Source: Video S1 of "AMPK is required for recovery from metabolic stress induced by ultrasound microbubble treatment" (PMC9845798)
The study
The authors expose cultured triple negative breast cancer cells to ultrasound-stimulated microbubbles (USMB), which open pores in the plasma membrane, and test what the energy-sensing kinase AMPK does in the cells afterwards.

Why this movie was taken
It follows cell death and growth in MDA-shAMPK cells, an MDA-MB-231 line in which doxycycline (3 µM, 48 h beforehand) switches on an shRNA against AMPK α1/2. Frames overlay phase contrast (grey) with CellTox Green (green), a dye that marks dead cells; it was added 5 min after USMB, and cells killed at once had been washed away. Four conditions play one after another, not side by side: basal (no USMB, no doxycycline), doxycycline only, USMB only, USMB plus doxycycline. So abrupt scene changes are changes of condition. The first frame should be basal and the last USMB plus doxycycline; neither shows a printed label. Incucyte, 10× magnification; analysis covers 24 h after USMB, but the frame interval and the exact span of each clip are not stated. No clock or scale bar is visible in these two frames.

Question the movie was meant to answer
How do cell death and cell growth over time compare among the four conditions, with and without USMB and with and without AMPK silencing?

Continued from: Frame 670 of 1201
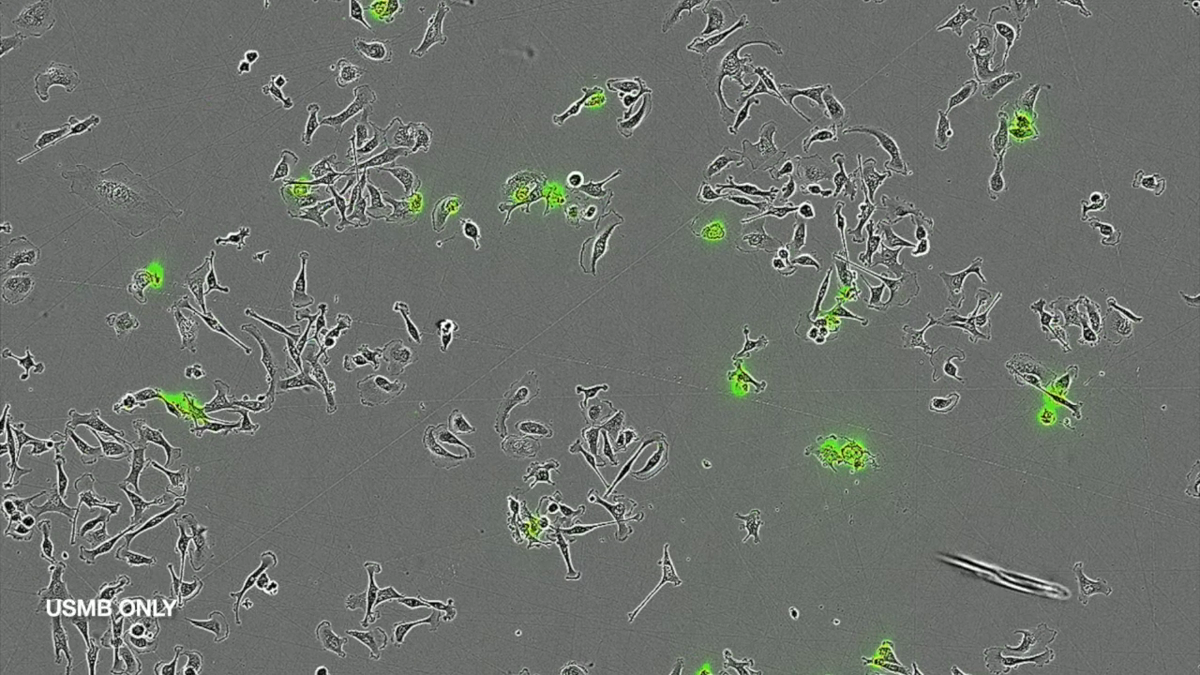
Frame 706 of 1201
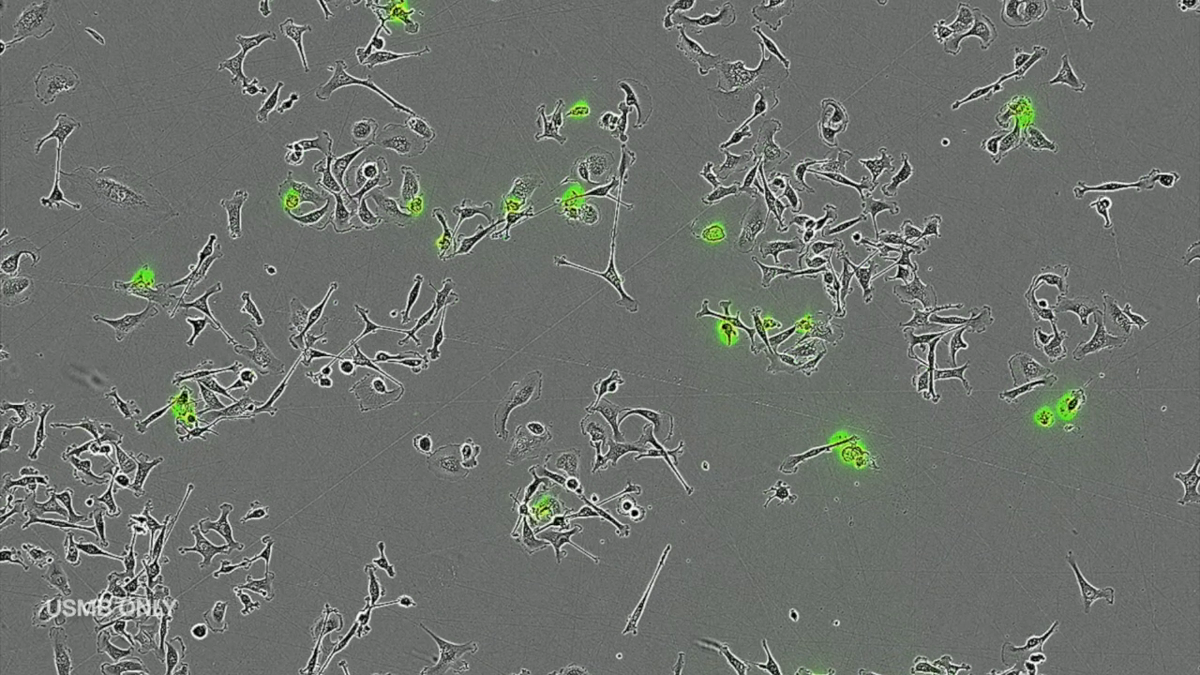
The survivors are now probably cycling as well as moving, with little additional death. In the upper right group, CellTox-negative cells round up in pairs and clusters, then largely give way to crowded, spread cells by the end. This strengthens the case for mitosis resuming after USMB. If so, these cells have regained enough ATP and ion control to divide, although AMPK's contribution remains unseen.

Just left of that group, a compact crescent cell becomes bipolar, then branches at its leading end while drawing out a very long trailing process. Its front probably advances faster than its rear detaches, so the actin and adhesion machinery is working.

No clear new death appears. Three stained sites below the upper right group are drawn together by living cells, and an elongated CellTox-negative cell crawls off the right-hand pair, leaving both dead bodies in place. Two lower-edge sites move out of view, so the slightly lower count is not recovery. The anchored flat corpse stays stained.

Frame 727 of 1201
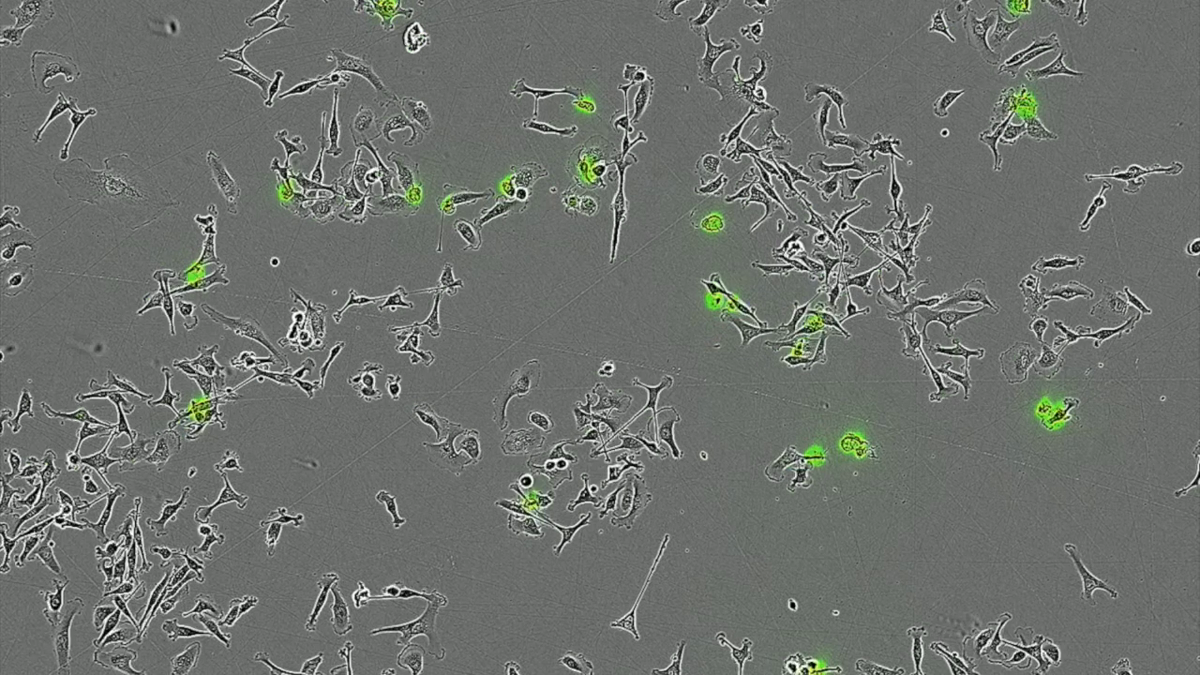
The cells that survived USMB keep dividing, so many have enough ATP and ion control to cycle. At the edge of the lower left group, one rounded CellTox-negative cell becomes a pair at the start of the interval, and a second rounds up and splits into a bright two-lobed pair soon after, as in cytokinesis. In the group just above, rounded cells increase to about four and then form an irregular unstained clump, so healthy daughters are likely but blebbing cannot be excluded. The lower left and upper right groups also look denser.

New death is not clearly seen. An elongated cell retracts leftward from the lower central corpse, carrying stained material with it, so one patch becomes two by adhesion and traction. The right-hand pair is pulled together, one lower-edge site returns to view, and a site newly visible at the upper right edge may have entered the field.

The long branched cell withdraws its forked end into a single tapering process, so its protrusions were exploratory.

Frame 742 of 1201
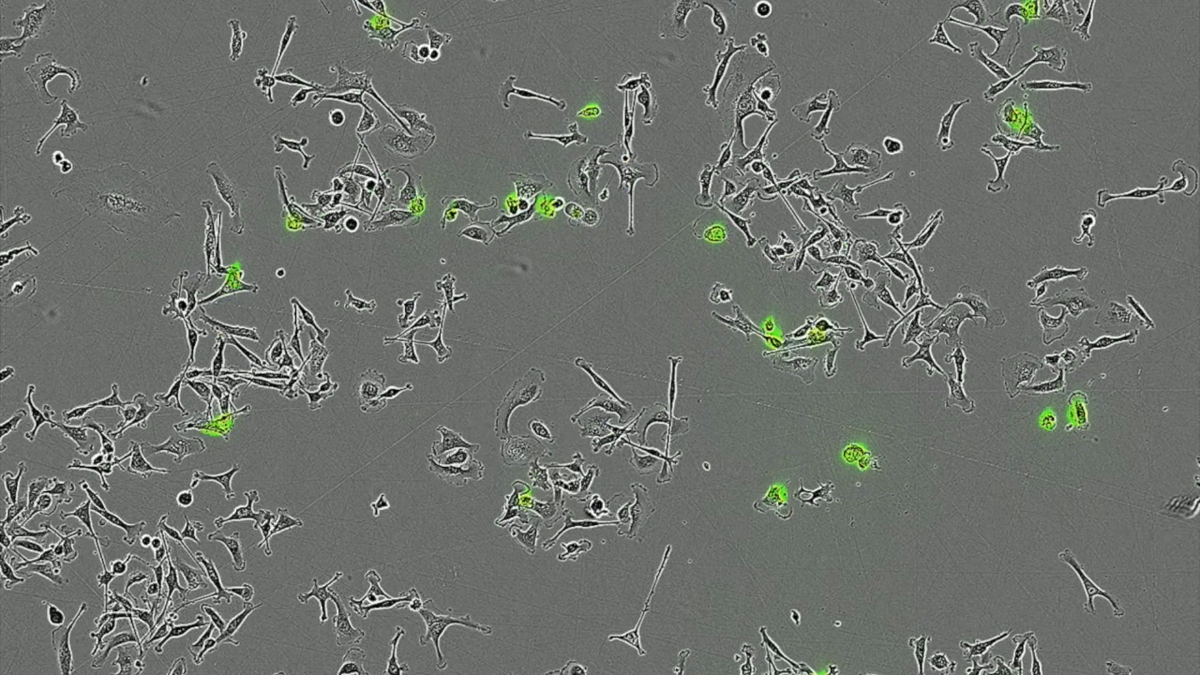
The recovered cells keep dividing, and one isolated sequence can be followed from start to finish. At the far left, one of two neighbouring spindle-shaped cells withdraws its processes and rounds up, stays a single CellTox-negative sphere for about half of the interval, then becomes a pair by the end. That order fits mitosis with cytokinesis, so this cell's membrane and ATP supply were good enough to build a spindle and divide. Other unstained rounded cells and pairs, more scattered than before, suggest further divisions. Whether AMPK made this possible is not visible.

No clear new death appears; about twenty CellTox sites remain, mostly rearranged. The corpse left of the upper right group shifts quickly late on, moving beside another stained site, while its living neighbours change shape around it; they probably push or drag it. The right-hand pair separates again, so its earlier coming together was temporary. Near the top, an elongated cell pulls away from a stained body and leaves it behind, so adhesion between living and dead cells is reversible.

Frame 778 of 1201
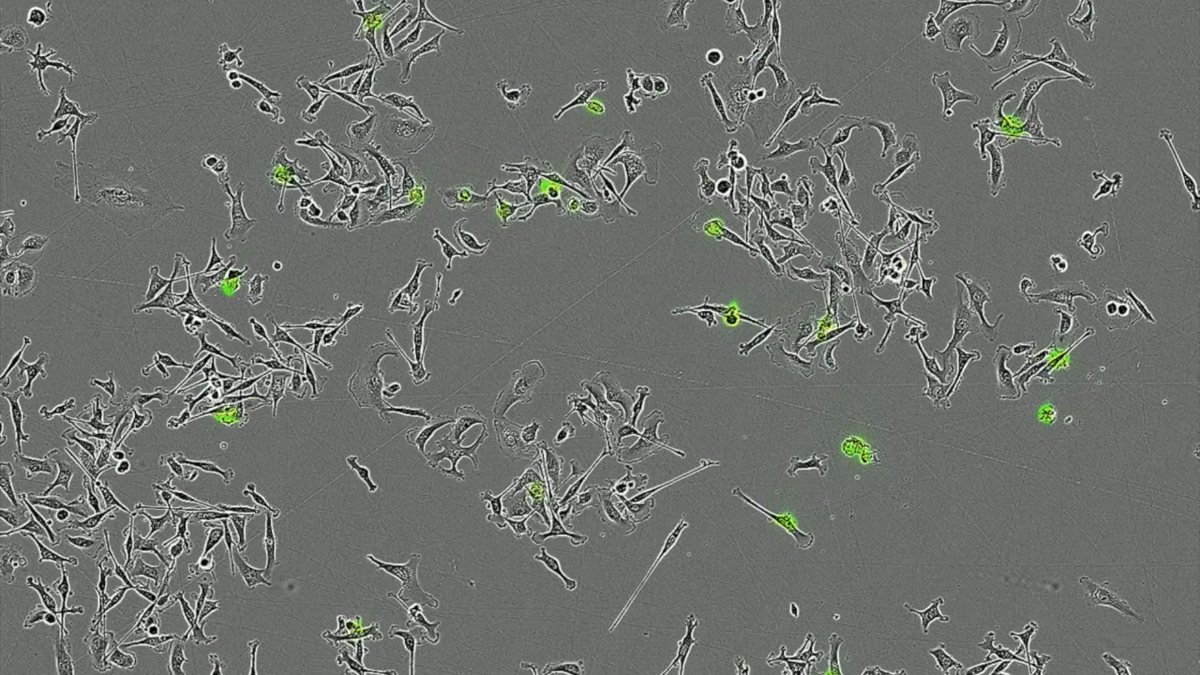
The population exposed to USMB is now growing by repeated division, with only sparse late death. Near the top, two rounded CellTox-negative cells become a row of about four, probably two neighbours dividing almost together. The far-left mitotic pair has given way to spread, unstained cells, as expected if both daughters survived. The lower left and lower central groups are denser, so USMB has not permanently arrested these survivors, although AMPK's role remains unseen.

One new CellTox site appears late in a small group near the lower edge. Small rounded, granular bodies sit there unstained through much of the interval before one abruptly takes up dye, so delayed death in place is likely, with blebbing or fragmentation before the membrane failed, whether from injury or ordinary turnover.

Living cells keep moving the early dead. The upper body of the right-hand pair joins the group above while its partner stays fixed, ruling out stage drift. Nearer the centre, a stained flat patch now lies on an elongated, slowly shifting cell; this is probably adhering dead material, but a resealed, dye-stained survivor cannot be excluded.

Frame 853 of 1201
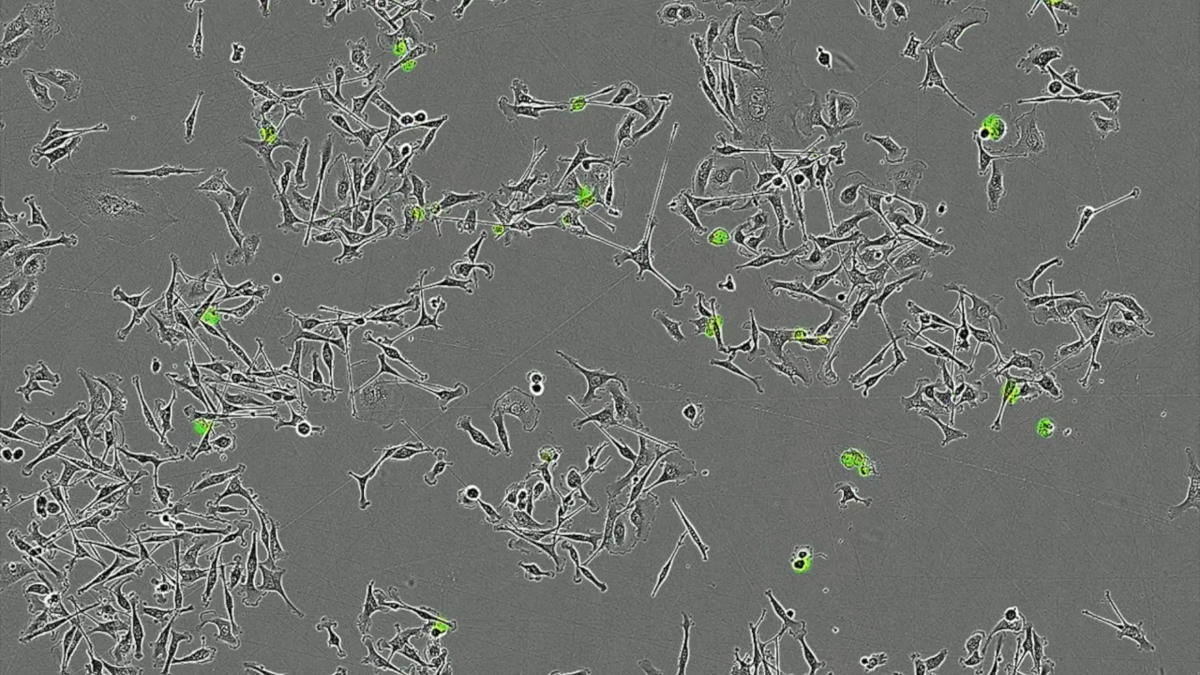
The population exposed to USMB is still expanding by division, and one sequence helps settle an earlier ambiguity. The elongated cell with a CellTox patch, below the anchored corpses, crawls for a while, shortens, rounds into one dark body and then becomes two largely unstained bodies with the stain beside them. This looks like a division, so the patch is probably dead material stuck to a living cell; a dye-stained, resealed survivor is now less likely.

Other unstained cells round up and pair beside corpses, including the upper right one and one below the upper right group, then mostly re-spread. Contact with dead cells therefore does not evidently stop neighbours cycling. Daughters and migrants extend several groups toward one another, though gaps remain.

No new death is clear: one stained site in the upper right group splits in two, and a top-edge site probably entered the field. CellTox dims across the culture: even the corpses that never moved have now lost most of their peak signal, probably as their DNA degrades or disperses. The lower central patch fades with them, so fading is not recovery, and a weakly stained late death would be easier to miss.

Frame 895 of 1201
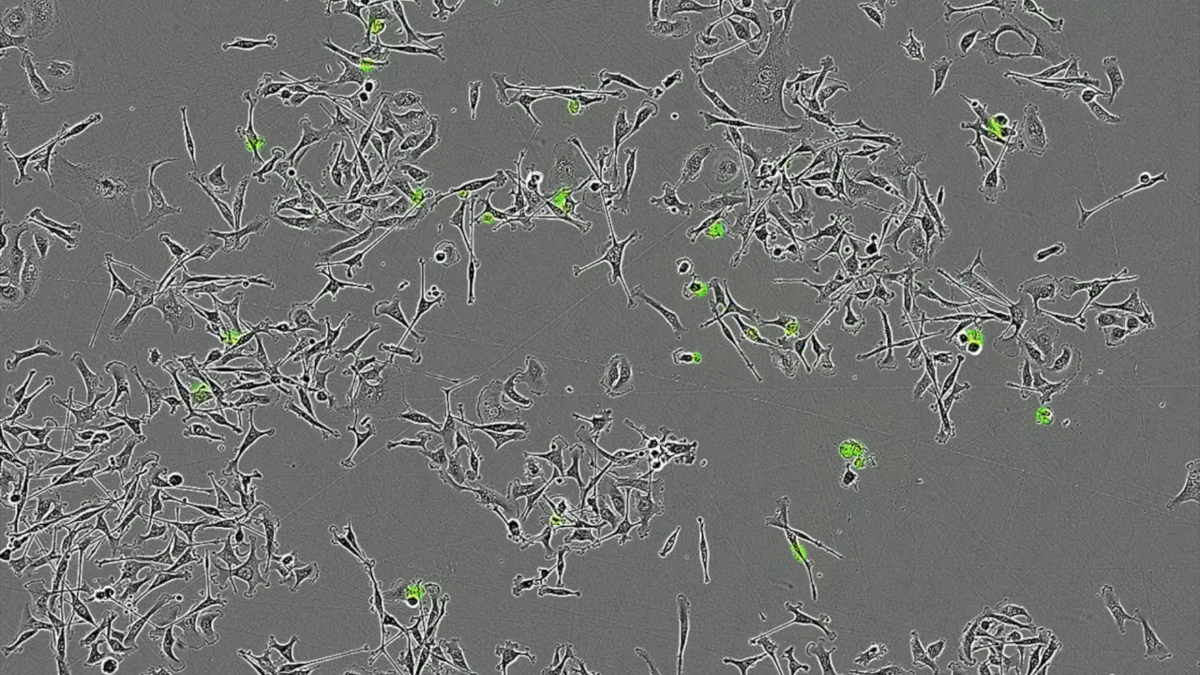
The surviving cells, now near the end of their clip, still divide and produce viable-looking daughters. The two rounded bodies beside the stain, below the anchored corpse, re-spread into crossing spindle-shaped cells with the patch still attached, which strengthens the reading of dead material carried through a division. At the edge of the lower left group, two cells apparently become three, then four rounded unstained bodies that give way to small spread cells, probably near-synchronous divisions. Above the lower central group, a rounded cell becomes a pair and flattens, so daughters can rebuild adhesions.

Cells now cover about twice the area they did at the start of this clip, against roughly 1.8-fold in the unwounded, more crowded conditions. In HL-60 cells, those actually perforated largely stopped proliferating over the next day (PMC7933147), so many dividers here may be cells that escaped perforation; no marker tells the two apart. AMPK's share is also unseen.

No new death is clear. One stained site below the upper right group splits, and a part ends beside a compact cell in the gap, probably dragged there. Most CellTox sites still trace to the early toll, so USMB's lasting mark in this field is early loss rather than blocked growth.

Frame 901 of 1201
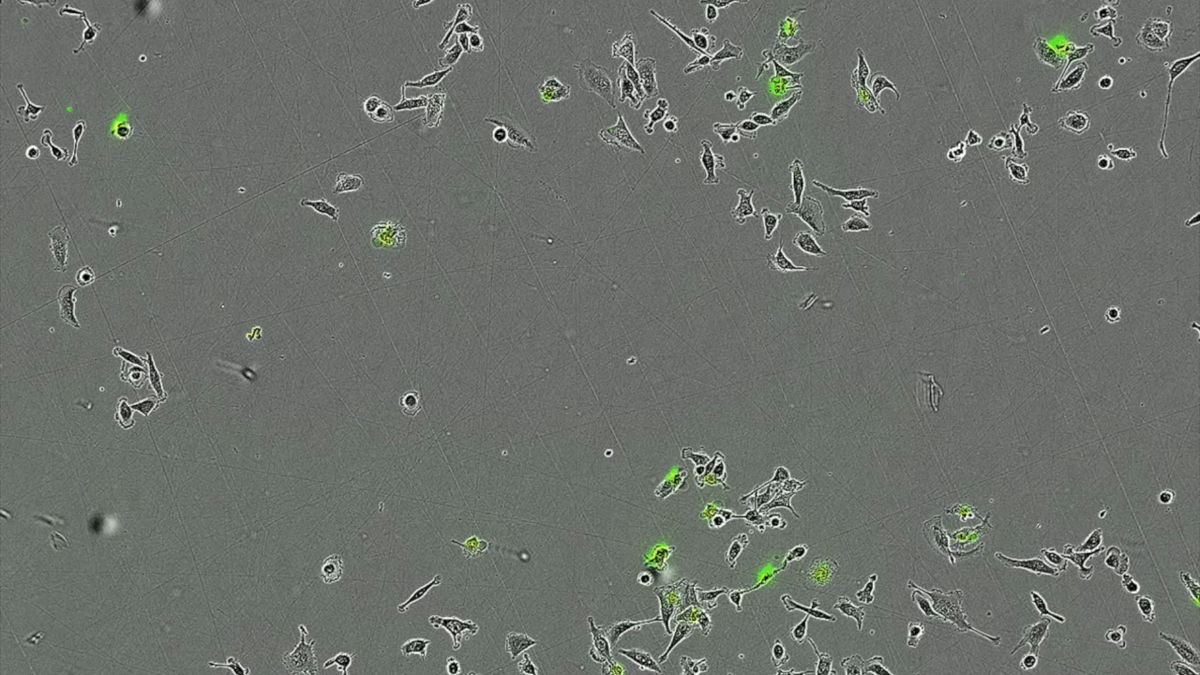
The population has changed once more. By the stated order these cells received both USMB and doxycycline, so if knockdown worked they must repair and recover with little AMPK. No label is visible yet, and the sudden thinning of the culture is not death among the recovered cells.

CellTox already marks about twenty sites, much the same number as at the USMB-only start and far above either unwounded start. These cells are sparser, however, so the sites amount to about one for every six cell bodies, against one in nine before. Wounding therefore again probably left attached cells that failed to reseal. Some are flat, granular ghosts. One near the lower right holds two stained spots, perhaps a binucleate corpse, and a living, unstained crescent cell curves around it. Diffuse signal beyond some outlines could be released DNA or focus blur.

Most attached cells still exclude the dye, so if knockdown worked, high AMPK is not strictly required for early membrane integrity. The higher stained fraction would fit poorer early survival without AMPK, but with one field, an unknown number washed away and an ultrasound dose that may differ, it cannot be credited to AMPK loss. Many cells are compact or rounded, as at earlier starts; re-spreading and division will be the better test.

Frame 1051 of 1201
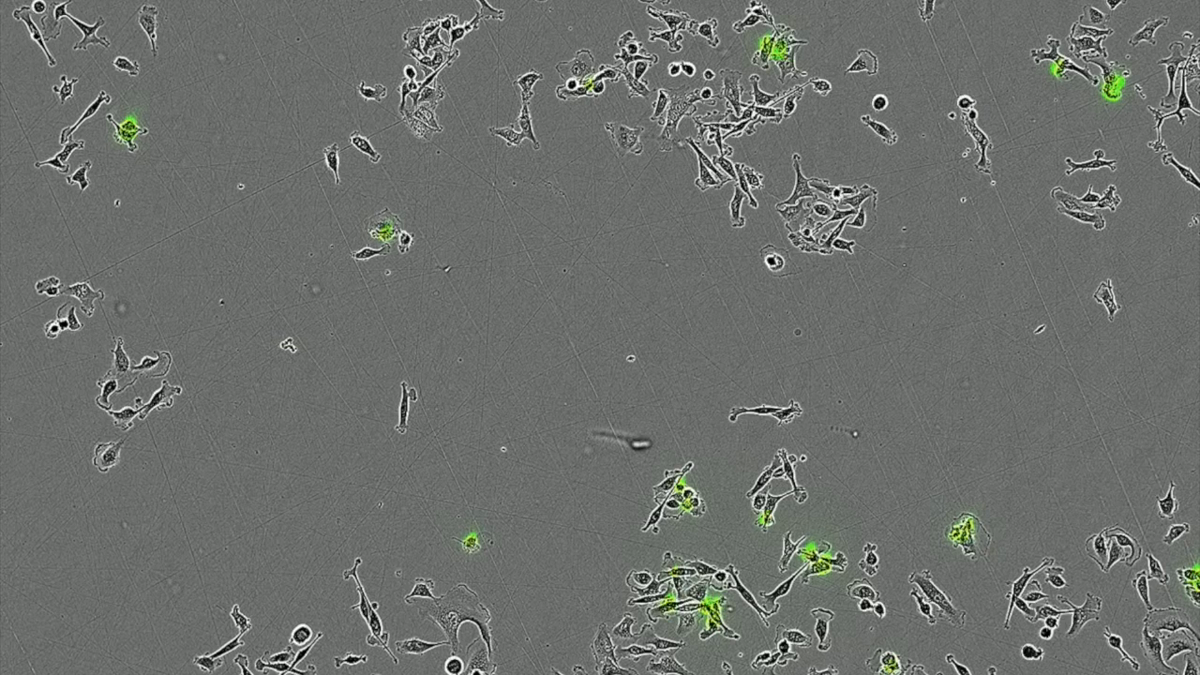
The wounded, doxycycline-treated population is re-spreading, crawling and beginning to regrow. The USMB + DOX label confirms the condition. An isolated rounded cell in the left-central gap quickly elongates and stays CellTox-negative. In the group below the top central cells, unstained rounded bodies cluster, then give way to a crowded, mostly spread group, which fits mitosis resuming. If knockdown worked, survivors can power actin and probably spindle assembly with little AMPK, perhaps because nutrients and residual kinase suffice. Covered area is up about 1.3-fold, behind USMB only at the same point (about 1.5-fold) but level with the unwounded cultures (1.3 to 1.4-fold), so no lag specific to wounding without AMPK stands out.

Most CellTox sites trace to the initial toll, and living cells gather them into fewer patches; two corpses right of the lower central group merge this way. A stained body newly visible at the lower edge may be delayed death or an arrival.

At the two-spotted corpse, the unstained crescent cell beside it crawls over the stain, extends a broad, reshaping lamella around it and then draws in the separate corpse just above. The moving outline is therefore probably this living neighbour, carrying or engulfing dead material, rather than a dye-stained survivor.

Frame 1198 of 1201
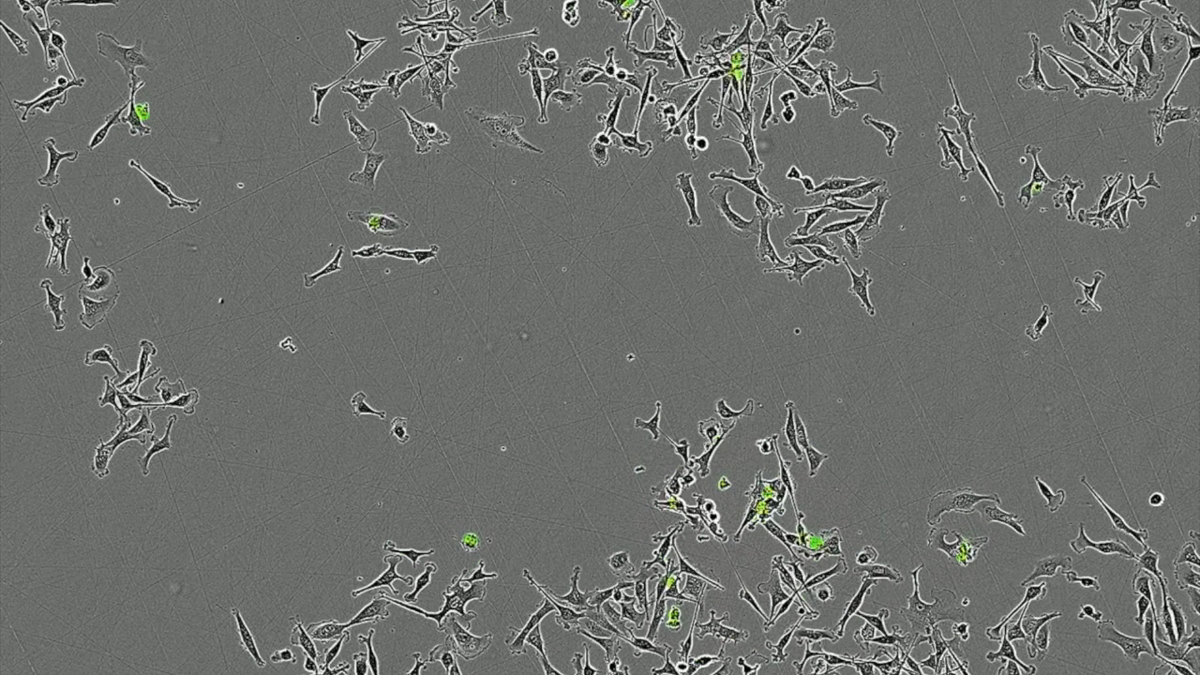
The wounded, doxycycline-treated population ends its clip growing. Scattered cells have become networks along the top and bottom, and unstained rounded pairs come and go among them, including one beside a stained spindle-shaped cell in the lower central group. Covered area has risen about 1.9-fold since the clip began, against about 2.1-fold for USMB only and 1.8-fold unwounded. If knockdown worked, these survivors can still crawl, probably divide and sustain regrowth with little AMPK, presumably because nutrients and residual kinase cover the ATP demand. The open areas mostly reflect a sparser start.

CellTox sites, about twenty at the clip's start, are now roughly a dozen, smaller and less diffuse, as corpses merge, leave the field or degrade; the isolated corpse near the centre never moves, yet keeps only about a quarter of its peak signal. This is not recovery. Late death is sparse. An elongated cell in the upper right gap touches two unstained round bodies; the smaller becomes CellTox-positive early and rides on that cell, while the larger detaches and re-spreads, so one died and its neighbour lived.

The cell carrying the two-spotted corpse keeps changing shape and shows an unstained, branched body beside the stain, which supports a living carrier.

